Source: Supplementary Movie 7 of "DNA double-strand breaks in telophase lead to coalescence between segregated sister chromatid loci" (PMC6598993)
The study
The authors arrest Saccharomyces cerevisiae in telophase with the temperature-sensitive cdc15-2 allele (37 °C), when sister chromatids have already been segregated to the two cell bodies. They generate DNA double-strand breaks, mostly with the radiomimetic drug phleomycin, and examine how the cells respond.

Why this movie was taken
It is one of several short films of bulk nuclear DNA in single cells, with a mock-treated cell filmed for comparison. This cell was filmed about 1 h after phleomycin (10 µg/mL) was added. The histone variant H2A-mCherry (red) labels all nuclear DNA. The white outlines of the cells are probably from bright field; the paper does not say so for this movie. Single panel, wide-field microscope, single focal plane. Stated timing is 2 s per frame for 2 min; the file has more frames than this implies, so some are probably repeated or interpolated. No clock or scale bar is visible in the frames supplied.

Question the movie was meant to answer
How is the histone-labelled chromatin arranged in a telophase-arrested cell after phleomycin, and does its shape or position change over two minutes?

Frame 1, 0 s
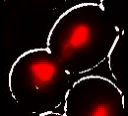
A budding yeast cell divides its nucleus without dismantling the nuclear envelope: the spindle elongates through the bud neck and pulls one set of sister chromatids into each cell body. The kinase Cdc15 then acts in the mitotic exit network, which maintains the Cdc14 release that began in early anaphase (PMC4287440), so that CDK activity falls and cytokinesis can follow. With cdc15-2 inactive, the cell stalls just before that step. This makes double-strand breaks an unusual problem: high CDK activity generally favours homologous recombination, yet each broken chromatid's sister, the preferred template, lies in the other body. The movie asks whether chromatin stays put after about an hour of phleomycin.

The cell has the expected late-mitotic layout, two bodies still joined at a neck, each holding one compact H2A-mCherry mass. The arrangement is uneven, however. The mass in the larger body, probably the mother, sends a dimmer extension toward the neck, and a barely detectable trace continues toward the other mass, which is broad and sits close to the neck. The extension could be trailing chromatin, such as late-segregating rDNA, chromatin drawn back toward the neck, or histone in a stretched nucleus. One focal plane cannot show whether DNA spans the neck, and a single frame cannot attribute this shape to damage.

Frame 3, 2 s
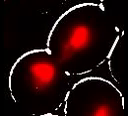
The arrested cell keeps its segregated chromatin in place: over this short step neither H2A-mCherry mass moves toward the neck or away from it. All the cells shift together slightly, so the small displacement of both masses is drift rather than chromatin transport.

The extension from the larger body's mass persists, still fading toward the neck, which makes it unlikely to be noise from a single exposure. Something holds histone-bearing material there for at least seconds, but trailing chromatin and a drawn-out nucleus both remain possible. The mass in the smaller body has a slightly rounder edge facing the neck. A nucleus could flex like this as microtubules push or pull on it or as its chromatin fluctuates, but one small change could equally come from focus or pixel sampling, so it does not yet show a response to breaks.

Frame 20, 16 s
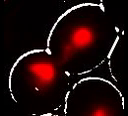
The chromatin in both cell bodies is changing shape within seconds, although the sister masses stay apart. In the larger body, the elongated H2A-mCherry mass gradually rounds up and its centre shifts slightly away from the neck, mostly after 11 s. The cell outlines hold still, so this is not drift. Its dim extension stays behind and becomes more distinct, joined to the mass by a narrower waist, as if a tethered portion did not follow the bulk. In the smaller body, the mass becomes a wedge, with its broad part still near the neck and one corner drawn out away from it.

This progressive reshaping makes pixel sampling alone unlikely, though an irregular nucleus turning through the single focal plane could look similar. Microtubule forces on the spindle poles are a plausible cause, since nuclei can deform this fast, whereas break repair usually takes many minutes. The bulk mass is not moving toward its sister here, and without the mock-treated cell this mobility cannot be attributed to phleomycin.

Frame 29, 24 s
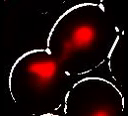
The two segregated nuclei behave as if a thin histone-bearing strand might still link them through the neck. In the larger body, the compact mass creeps a little further from the neck while its dim extension stays anchored and becomes narrower, tapering most clearly by 24 s almost to the other mass. The gap closes mainly from the other side, though: in the smaller body, the wedge flattens as its far edge retracts, and the corner facing the strand sharpens and pushes into the neck, while the strand itself does not brighten there.

An undivided nuclear envelope stretched along the spindle, or a lagging chromatin thread, would explain this alignment; H2A-mCherry alone cannot separate them, and blur from two bright masses could help close the gap. The bulk masses are not coalescing: one recedes from the neck while the other shifts by a similar small distance toward it, so their separation hardly changes. The edge of a neighbouring nucleus also shifts within a still outline, but that cell received the same drug and lies mostly out of view, so it cannot tell ordinary nuclear motility from a damage response.

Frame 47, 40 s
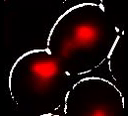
The possible link between the segregated nuclei becomes less convincing, although the larger body's nucleus keeps its extension. That strand fades nearest the neck, mainly after 32 s, while the remainder broadens and curves; by 40 s it ends bluntly, with a darker gap before the other H2A-mCherry mass. A slack thread or nuclear projection recoiling would look like this, but so would a strand tilting out of the single focal plane. Bleaching may hide the faintest part, so the frames do not show a bridge being severed.

In the smaller body, the chromatin's outer corner draws in, making the wedge more compact and shifting its centre slightly toward the neck. The larger body's mass inches away from the neck, so both move the same way along the cell axis within still outlines. The elongated spindle, if intact, could slide both nuclei together under astral microtubule forces. The sister masses remain apart, so this is not coalescence.

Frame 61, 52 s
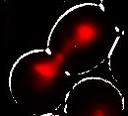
The smaller body's nucleus now sends a finger of chromatin into the neck, the clearest movement toward the sister so far. The corner facing the neck sharpens by 46 s, lengthens quickly through 47 to 50 s, and by 52 s ends in a small knob on a narrower stalk, while the bulk H2A-mCherry mass stays behind as a tilted wedge. The larger body's strand narrows and straightens but brightens little beyond its tip, and the knob meets it in a nearly continuous line. The 40 s gap therefore closes because the finger fills it, which does not show whether a fainter thread already crossed there.

Such directed extension within seconds suggests pulling, probably by microtubules acting on a spindle pole or an attached part of the nucleus, or by tension along a shared nuclear bridge. The knob could be a chromatin cluster at the leading point. Stepwise growth from the corner favours real extension, although a finger tilting into focus could contribute. The larger body's mass barely moves, so the sisters have connected in projection without coalescing, and damage dependence remains untested.

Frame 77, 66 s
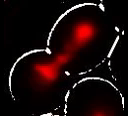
The chromatin bridge now looks like a lasting structure rather than a brief protrusion. The smaller body's finger stays in the neck throughout. Its knob swings toward the middle of the neck, mostly between 56 and 61 s, then holds there as a broader H2A-mCherry cluster, just on the larger body's side. The larger body's dim strand still meets it, so the two masses remain linked in projection, although one plane cannot prove unbroken DNA.

Fast extension followed by holding suggests that a brief pull gave way to balanced tension, or that the narrow neck now confines the nuclear bridge. The bulk in the smaller body partly follows, leaning neckward as its far corner thins. The larger body's mass shifts mainly sideways and slightly toward the neck, chiefly in the last few seconds, more than its outline does. The gap between the masses has therefore narrowed slightly, which weakens the earlier idea of both sliding together, but this small approach is not merging and could reverse.

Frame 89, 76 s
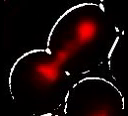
The connection between the segregated nuclei persists, but the slight approach of the two masses has reversed. The larger body's mass gradually backs away from the neck within a nearly still outline, and the dim strand keeps spanning the widened distance. Late in the interval, mainly after 74 s, the knob follows in the same direction and becomes rounder, while the stalk joining it to the smaller body's wedge lengthens. The bulk of that wedge stays behind, with its outer corner drawing in slightly.

The mass retreating first and the knob following is what a mechanically linked bridge would do if pulling on the larger body's nucleus drew the chromatin cluster along. Astral microtubules at its spindle pole are a plausible source of force, although the knob could be moving independently or tilting in the focal plane. So far, the larger body's mass has moved back and forth along the axis, whereas the knob has gone from the smaller body into the neck, paused and gone further; the bulk masses have not merged, and whether damage drives this remains untested.

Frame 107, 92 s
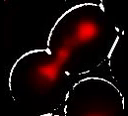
The cluster of chromatin in the neck now moves more than either sister mass. The knob creeps further into the larger body until about 86 s, lengthening and thinning its stalk, then slips partway back by 92 s. Meanwhile the larger body's mass barely moves and stays compact. This weakens the earlier idea that its retreat directly tows the knob, unless a slack or elastic link passes on the pull with a delay. A local back-and-forth motion along the bridge, perhaps driven by spindle or nuclear envelope tension, fits as well.

In the smaller body, the wedge flattens as the knob advances, then regains a lower corner as the knob slips back, consistent with a mechanical connection, though tilting in the focal plane could mimic both changes. The dim H2A-mCherry strand persists, so the sisters remain linked in projection but do not merge. The visible edge of a neighbouring nucleus dims much more than these masses do, within a still outline, so it is probably moving out of focus or out of view; being equally drug-treated and mostly unseen, that cell is no control for the bridge.

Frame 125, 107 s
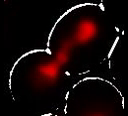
The chromatin cluster in the neck recoils toward the smaller body and then settles, so the bridge shuttles material back and forth rather than carrying it steadily toward one sister. The knob continues its backward slip until about 97 s, shortening and thickening its stalk, then holds just on the larger body's side of the neck, close to where it rested at about 66 s. A fast slip followed by a pause suggests an elastic link relaxing, or a shift in the balance of spindle and nuclear envelope forces.

The smaller body's wedge loses its lower corner and flattens as the knob returns, the opposite of the earlier pairing, which weakens my suggestion that the two are simply coupled. The larger body's mass sways sideways and slightly neckward until about 96 s, returns, and then elongates toward the dim strand. By 107 s the knob is fainter by about 15%, mostly after 100 s; the larger body's mass keeps its brightness over those seconds, so chromatin spreading or defocus of the knob is likelier than bleaching. The H2A-mCherry masses remain linked in projection and unmerged.

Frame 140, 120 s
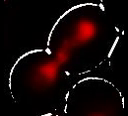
The bridge settles into a quiet phase, with the chromatin cluster holding just on the larger body's side of the neck while both sister masses change shape locally. The larger body's mass gradually rounds up, leaving its dim strand joined to the knob and slightly kinked, which suggests a link under little tension. In the smaller body, the flattened wedge regains its lower corner, mainly after 111 s, although the knob barely moves. Wedge shape therefore does not simply follow the knob, and local nuclear flexing or rotation through the focal plane is more likely.

Over two minutes, histone-bearing material extended into the neck and shuttled there within seconds, but the bulk H2A-mCherry masses never merged. A shared, stretched nucleus moved by spindle and astral microtubule forces could explain this, as could a chromatin bridge. A single damaged cell cannot show whether phleomycin caused it; that needs the mock-treated cell, and more cells of each kind.

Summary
In cdc15-2 arrest, anaphase has separated the sister chromatids, but mitotic exit is blocked. Both nuclear masses therefore remain in one uncleaved mother-bud unit, probably within a continuous envelope and with an elongated spindle, neither of which is labelled here. At 0 s each body holds a compact H2A-mCherry mass, and the larger body's mass trails a dim extension toward the neck. By 24 s that mass has rounded up and receded, leaving a thin strand that nearly spans the gap; the strand fades near the neck by 40 s. Around 47–52 s the smaller body's mass extends a knobbed finger into the neck, filling that gap and meeting the strand in projection. The knob rests just on the larger body's side of the neck until about 72 s, advances until about 86 s, slips back until about 97 s and holds near its earlier resting place until 120 s. The bulk masses reshape throughout but never merge, and end about 6% farther apart than they began. Microtubule forces or tension along a shared nucleus could explain these fast, reversible movements.

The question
The movie answers this for one cell. Its chromatin forms two bulk masses linked in projection by a dim strand, and both shape and position change over two minutes. The 0 and 24 s frames show the larger body's extension thinning into a strand; 52 s shows the new finger from the smaller body; 92 and 120 s show a persistent knobbed bridge with separate masses. In the mock-treated cell of the same study (Supplementary Movie 4), the masses lie farther apart, roughly two thirds of the cell length against two fifths here, and their centres wander by only about 2% of cell length, against 6–8% here. That cell also has a tapered tail and a faint thread, but the signal falls close to background at the neck and no knob forms. So a faint thread alone does not mark damage, whereas the knobbed bridge is seen only in the treated cell of this pair. One cell of each kind cannot establish a phleomycin effect. One focal plane cannot prove that DNA is continuous or exclude some tilting into focus; clipped brightness hides detail inside the bulk masses for about the first 75 s, and bulk histone label cannot show whether particular sister loci meet. Later work cites sister loci moving closer and coalescing after breaks in late mitosis (PMC12604858), but this movie does not resolve loci.

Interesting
1. The bridge carries a discrete chromatin cluster from 52 s onward, which grew out of the smaller body's mass and then shuttles rather than spreading evenly. It could be a particular region such as rDNA, or a fold or bulge of the nucleus. The cluster and its origin are clear, its identity a guess. Net1-GFP, a nuclear envelope marker and tagged loci, imaged in z-stacks, would distinguish these.

2. Both bulk masses end displaced the same way along the cell axis, the larger body's by about 8% of cell length away from the neck and the smaller body's by about 6% toward it, within nearly still outlines. The spindle may slide as a unit under astral microtubule pulling, but the two move at partly different times, so sliding cannot be the whole story. I am confident of the shift, less of the cause. Labelled tubulin and spindle poles, dynein deletion or brief nocodazole would test it.

3. The smaller body's wedge keeps a dim H2A-mCherry zone on its side away from the neck. It could be less compact chromatin or out-of-focus nucleus; I favour focus, with low confidence. Fast z-stacks with an envelope marker, in mock and treated cells, would decide.

